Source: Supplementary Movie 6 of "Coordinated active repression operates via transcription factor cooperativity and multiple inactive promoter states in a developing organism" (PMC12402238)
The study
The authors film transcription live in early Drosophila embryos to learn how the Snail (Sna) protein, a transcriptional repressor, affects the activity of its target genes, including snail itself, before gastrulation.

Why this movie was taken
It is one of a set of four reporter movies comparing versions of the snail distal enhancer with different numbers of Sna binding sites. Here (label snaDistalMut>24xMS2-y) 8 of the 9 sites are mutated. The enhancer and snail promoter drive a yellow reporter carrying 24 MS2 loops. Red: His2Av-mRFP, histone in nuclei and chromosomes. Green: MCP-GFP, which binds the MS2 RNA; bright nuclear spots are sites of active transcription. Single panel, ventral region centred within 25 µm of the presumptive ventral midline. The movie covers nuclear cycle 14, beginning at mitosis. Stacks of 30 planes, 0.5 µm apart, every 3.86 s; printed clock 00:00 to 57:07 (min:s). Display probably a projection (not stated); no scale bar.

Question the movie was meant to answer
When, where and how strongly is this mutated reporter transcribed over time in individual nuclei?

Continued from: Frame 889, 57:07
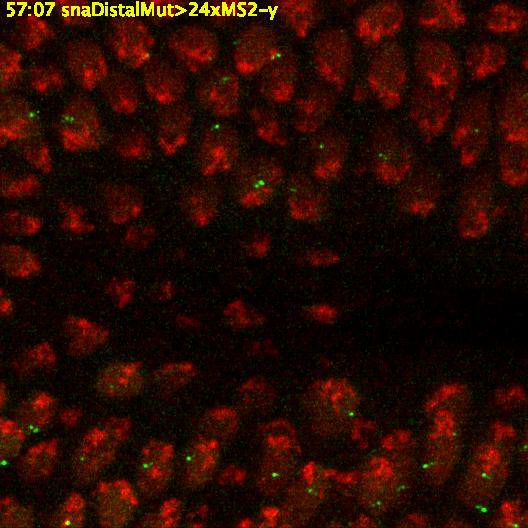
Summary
Ventral nuclei finished mitosis, re-formed, and transcribed a snail-enhancer reporter until the mesoderm folded. Activators, probably Dorsal and Twist, should drive it, while the mutations weaken direct Snail binding. MCP-GFP spots report nascent RNA. At 00:00 His2Av showed a wave from metaphase to anaphase, with no detectable transcription; segregation ended by about 00:46. Nuclei then swelled and decondensed in the same order, the late side catching up only after about 02:18, and were nearly uniform by 04:07, while the layer drifted out and back. The first reporter loci lit at 04:30–04:53, half the nuclei were active by about 07:10, nearly nine in ten by 11:19, and nearly all by 16:59. Output per nucleus peaked near 19:00, then sagged by about a fifth by 40:16 while individual loci fell silent and some refired. Chromatin grew patchier and nuclei more angular, as expected during cellularisation. Output fell faster from about 42:00. From about 45:40 the layer narrowed across the presumptive midline, from 50:41 nuclei began leaving the surface there, and by 57:07 a furrow-like gap spanned most of the field, flanked by tilted nuclei, some still transcribing.

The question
Partly answered. The reporter was undetectable through 04:07, began by 04:53, and reached almost every nucleus by 16:59, including most of one edge that had lagged. About nine nuclei in ten carried a spot from then until about 43:52, with asynchronous fading and refiring; spot brightness peaked near 19:00 and declined slowly before the number of active nuclei fell. Strength is only relative, because brightness is in display units and many bright spots are near saturation. After 49:39 loss cannot be read as shut-off: groups of spots vanish within eight seconds at 49:47 and 56:44, when the imaged depth or tissue probably jumped. In the paper's movie of the same reporter with its Snail sites intact, output rises slightly later and falls over the same late window, so the late decline does not require the mutations. That is one embryo each, with unknown display scaling. The sign of the lost input is also open: other work assigns negative snail autoregulation to the proximal enhancer and implicates the distal one in positive feedback (PMC12135202).

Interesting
First, onset did not follow the mitotic wave. Among 118 tracked nuclei, start times spread over several minutes and showed no correlation with position along the wave, whose delay was well under a minute. Stochastic activation probably outweighs so small a head start. I am fairly confident, though position stands in for each nucleus's own anaphase; aligning traces to it would finish the test.

Second, from about 53:46 reporter spots tend to lie at the nuclear end away from the furrow, opposite concentrated His2Av, in about eight in ten cases on both flanks at 57:07. This may reflect Rabl-like polarity, with heterochromatin apical and the reporter locus deeper. I am fairly confident of the pattern, less of its cause. Full stacks with centromere and membrane markers, and reporters inserted at other sites, would test it.

Third, several spots split into close pairs, at 15:10, around 30:06 and again at 57:07. They may be replicated sister chromatids firing together; DNA is duplicated relatively early in cycle 14, and the sisters stay so close that they are hard to resolve (PMC8302612). This is likely but unproven; DNA labelling of the locus with a replication marker, plus separate intensity traces, could show whether sisters burst independently.

